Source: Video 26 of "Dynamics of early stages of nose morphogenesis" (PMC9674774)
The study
The author films living chicken embryos by time-lapse microscopy and tracks tissue movements by particle imaging velocimetry, to study the mechanics of how the nose, and with it the eye and mouth regions, take shape.

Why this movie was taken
It belongs to a small group of movies following movements of the surface ectoderm and the layers beneath it, here in the eye area around the time of lens formation. Imaging is in white light with no staining or fluorescence, so grey levels are only optical contrast. Single panel. Labels in the first frame mark the forming lens (left edge), the eye stalk and the brain vesicles (right). No treatment is mentioned. Scale bar 250 µm. Frame interval and total duration are not known.

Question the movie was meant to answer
How do the surface and the underlying tissue of the eye region move and change shape over time?

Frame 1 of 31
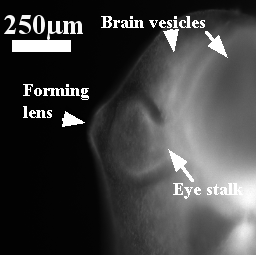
The optic vesicle, an outpocketing of the forebrain wall, lies just beneath the surface ectoderm in this living chick head and stays joined to the brain by the eye stalk. From other work in chick, the ectoderm over the vesicle thickens into a lens placode and then bends inward; both steps fail there when BMP is blocked, and blocking the Rho kinase ROCK spares the thickening but stops apical constriction and bending (PMC4736041). The placode and vesicle normally invaginate together into a lens pit and a two-layered optic cup (PMC4440930). Matrix between the two layers probably links them, and pressure inside the brain may add outward force. The movie asks how the surface and the layers beneath it move: together, or sliding past each other.

At this point the vesicle is a rounded chamber about 300 µm tall, set off from the brain by deep clefts above and below the stalk ("above" is probably toward the front of the head). The ectoderm over it bulges outward at the forming lens, and a faint dark line separates it from the tissue beneath. I see no clear inward pit or closed lens vesicle, so the eye is probably at the placode stage or just starting to invaginate. The unstained contrast blurs depths together, so a shallow pit facing another way could be hidden.

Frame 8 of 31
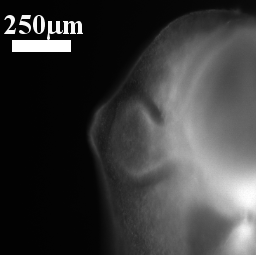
The eye rudiment has not measurably changed shape. The first seven frames repeat one still image, so only a single time step separates this view from the start, and the living tissue has had little time to move. The outline of the lens-forming ectoderm agrees with the first view to about 1 µm along the bulge, including its most protruding point and its upper shoulder. Nothing yet indicates that placode cells are tightening their apical ends, and there is still no clear pit.

The thin dark boundary between ectoderm and vesicle keeps its place to within a few micrometres, with no gap and no visible sliding. The clefts beside the stalk also hold still. The lower cleft is easier to follow only because the label that covered part of it is gone, so this is no sign of a narrowing stalk. The view serves as a starting shape: a smoothly convex placode lying on a rounded vesicle.

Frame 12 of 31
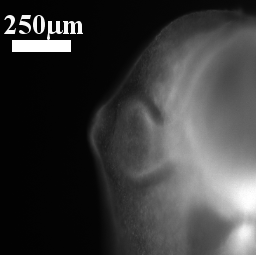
The lens-forming ectoderm begins to draw inward over its upper half, and the boundary with the optic vesicle goes with it. The bright surface line there lies roughly 4–8 µm nearer the brain, and the dark ectoderm–vesicle boundary shifts by a similar 4–8 µm, while the outermost point of the bulge holds its place. The tissue between surface and boundary keeps its thickness of about 70 µm, so the placode is not visibly thickening. Joint inward bending fits better, as expected if constricting placode cells are linked to the vesicle wall beneath, although shifts this small are close to what refocusing could produce.

Tissue just under the surface on the lower flank of the lens creeps a few micrometres toward the lens, while the vesicle's lower rim moves slightly the other way. This may be the start of surface tissue sliding over the vesicle, or a slight tilt of the head. No pit is visible. The stalk clefts move by no more than about 4 µm, so the early reshaping is mostly local to the lens–vesicle contact.

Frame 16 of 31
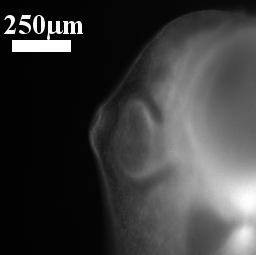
The lens-forming ectoderm now shows the first good sign of a shallow pit. Over the upper half of the bulge, a sharp line lies up to about 25 µm inside the faint outer rim and meets it at the most protruding point. This line is probably the placode's apical surface, dipping behind a rim of ectoderm nearer to or farther from us. Apical constriction of placode cells linked to the optic vesicle would produce such a dip, although a surface fold seen at an angle could look similar.

The line is already faint and blurred in the preceding frames and sharpens abruptly in this one, when the focus changes. Its position does not jump at that moment: it drifts inward by about 4–8 µm across the whole interval. The refocus therefore makes the dip clearer but does not create it, although the true onset cannot be timed.

The ectoderm–vesicle boundary is crisper and also lies a few micrometres deeper, fitting joint bending. On the lens's lower flank, tissue beneath the surface continues toward the lens while the vesicle's lower rim moves about 5 µm the other way, so sliding between these layers is becoming more likely; a head tilt could mimic it. The stalk and brain wall otherwise nearly hold their positions.

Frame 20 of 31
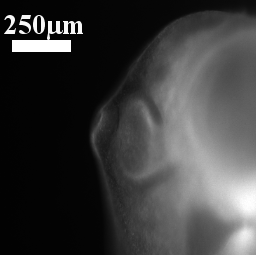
The lens-forming ectoderm keeps its shallow dip, and the dip probably deepens slightly. The sharp inner line persists through the interval and ends more strongly kinked, lying roughly 8 µm nearer the optic vesicle along most of its length, while the faint outer rim remains. This persistence favours a real, curved apical surface over a passing focus effect, although a fold seen obliquely is still possible.

The most protruding point of the ectoderm also retreats, by about 4–5 µm, while the stalk clefts shift by only a few micrometres. The bulge is therefore drawing in locally, as expected if placode cells constrict their apices while their bases stay linked to the vesicle. A slight tilt of the head surface could add to this.

The ectoderm–vesicle boundary moves inward by about 4–8 µm, nearly matching the surface, so the tissue between them keeps its thickness of about 70 µm and no gap opens. The two layers thus bend together. Along the lens's lower flank, however, superficial tissue still moves a few micrometres toward the lens as the vesicle's lower rim moves away from it, so some sliding probably occurs at the margin. The vesicle shows no clear folding into an optic cup.

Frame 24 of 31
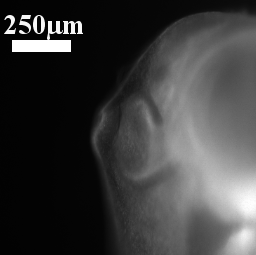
The lens-forming ectoderm and the outer wall of the optic vesicle hold together while the dip persists. The upper edge of the dip and the dark boundary beneath it both lie about 5–10 µm nearer the brain, so the tissue between them keeps a similar thickness, roughly 75 µm. The two layers therefore seem to move inward as a unit rather than slide, as expected if matrix ties placode bases to the vesicle. The head outline also shifts by a few micrometres, so part of this may be drift, although the stalk clefts barely move.

The pit does not clearly deepen. Its inner line becomes softer and more speckled while fine texture over the vesicle sharpens, so a focal change probably alters which part of the curved surface we see. The boundary is darker and traceable further along its upper part, but no widening gap shows that the layers are separating. The vesicle's cavity remains a rounded oval, with no visible folding into a two-layered cup: any bending is still slow and confined to the lens–vesicle contact.

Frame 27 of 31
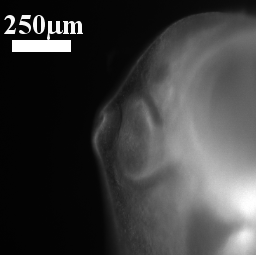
The lens-forming ectoderm now looks more like an early lens pit over a curved, thickened placode, although the pit has deepened by only a few micrometres at most. The dip's inner line is sharp again and its upper end turns in more abruptly, like a small lip. Such a hinge would form where constricting placode cells meet the unconstricted ectoderm around them, which is my inference since no cell shapes are resolved.

The ectoderm–vesicle boundary is now a smoother, more continuous arc bowed toward the vesicle and traceable further down, while the tissue between it and the dip stays about 75 µm thick. This supports the two layers bending together, held by matrix, with no sliding or gap. Refocusing probably supplies much of the added clarity, as speckle over the vesicle softens at the same time.

The vesicle's cavity stays oval, and the stalk and brain wall show no net movement, so a two-layered cup is still not evident.

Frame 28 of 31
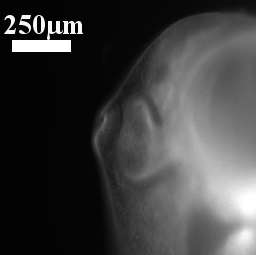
The lens pit holds its shape over this single step, with at most a slight sharpening at its upper end. There the dip's inner line hooks inward a little more and lies perhaps 5 µm nearer the optic vesicle, leaving a small dark notch beneath the lip. This fits continued tightening at the hinge between placode and surrounding ectoderm. The whole embryo also brightens in this step and the pit's edge gains contrast, so a change of lighting or focus could reveal the notch without real deepening.

The ectoderm–vesicle boundary keeps its inward-bowed arc and moves by no more than a few micrometres, without a gap, so the layers still appear coupled. The vesicle's cavity and stalk clefts stay within a few micrometres of their places. Deeper in the head, the brain tissue changes mainly in brightness, which gives no evidence of brain-wall movement driving the pit.

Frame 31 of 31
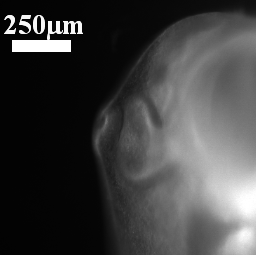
The lens pit becomes a little more cup-like in the last steps. Its inner line, a kinked hook before, is now a smooth crescent opening outward beneath the upper lip, and its deepest part lies roughly 5–10 µm nearer the optic vesicle, while the bulge's most protruding point stays put. Placode cells are probably still narrowing their apices, rounding the hinge into a pit, although refocusing could account for part of the smoother outline.

The ectoderm–vesicle boundary also moves inward by about 5 µm, so the placode keeps nearly the same thickness and no gap opens. This again favours the two layers bending together, with matrix the likely tether. The stalk cleft shifts by only a few micrometres, and the brain wall mostly varies in contrast, so neither visibly drives the bending.

Over the movie, the ectoderm goes from a smooth bulge to a shallow pit, drawing in at a steady pace rather than in one abrupt step. Under the pit the layers move inward as one, whereas on the lower flank tissue beneath the surface ends about 20–30 µm displaced relative to the vesicle's lower rim, toward the lens, most of it gained earlier. That suggests some sliding at the margin, unless the head tilted. The vesicle has not clearly folded into a two-layered cup, and the lens remains far from closing.

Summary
The lens-forming ectoderm sits on the optic vesicle, a forebrain outpocketing joined to the brain by the eye stalk. From other work in chick, this ectoderm needs BMP to thicken into a placode, and ROCK-dependent apical constriction to bend inward (PMC4736041). Links between the placode and the vesicle probably couple the two.

In frame 1 the ectoderm is a smooth bulge. Frames 1–7 repeat one still image, so the movie holds only 25 distinct time points, and frame 8 still shows the starting shape. By frame 12 the upper half of the surface and the boundary beneath it have both begun to move inward. A shallow dip is sharp in frame 16, when focus changes, but the surface moves smoothly through that change. It gains a lip by frame 27 and is a small crescent-shaped pit in frame 31. Over the whole movie the dip's surface retreats about 40–50 µm, the boundary about 35–45 µm and the bulge's tip about 20 µm, while the stalk clefts shift only about 10 µm. The placode stays about 70 µm thick. Compared end to end, the vesicle also looks shallower. The lens stays open and no two-layered cup is evident. Real time is unknown because the frame interval is not given.

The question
The movie answers this in large part. The surface changes from a convex bulge to a shallow, open pit (frames 1, 20, 27 and 31), and the ectoderm–vesicle boundary moves inward by nearly the same amount. Under the pit the two layers therefore bend together, with no gap opening. The brain wall and stalk move little, so the reshaping is mainly local to the lens–vesicle contact.

At the margin the layers behave differently. On the lower flank of the lens, speckle beneath the surface moves about 10–15 µm toward the lens while the vesicle's lower rim moves about 10–15 µm the other way, mostly between frames 8 and 24. This fits surface tissue sliding over the vesicle toward the forming lens, but a slight head tilt would also shift shallow and deep tissue apart. Sliding along the contact under the pit itself cannot be excluded. The images show neither forces nor real rates, so constriction and tethering remain inferences.

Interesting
1. The pit appears in only the upper half of the bulge, with a sharper upper lip (frames 20–31), and the most protruding point moves about 25 µm toward the lower side as the upper half draws in. Constriction may start off-centre, or the placode may be seen obliquely. Confidence is low to moderate. Optical sections with F-actin and phospho-myosin staining would distinguish these.

2. The optic vesicle seems to lose roughly a quarter of its depth between its outer boundary and its brain-side wall (frames 1 and 31). This could be the first step of cup formation, with the lens tissue pushing in or the vesicle wall bending itself. Confidence is moderate, because the edges are blurred. In earlier chick work, removing the placode before stage 13 prevented cup formation, whereas later removal left vesicles that began retinal differentiation (PMC4440930), so the timing of any such test matters. Inhibiting myosin in one layer, with 3D imaging, would test which layer leads.

3. A dark patch above the eye, between brain and ectoderm, is faint by frame 8 and gradually gains contrast, by about half, through frame 31. It could be a vessel, a gap in the mesenchyme or a focus effect. Confidence is low. Dye injected into the circulation and mesenchyme labelling would identify it.

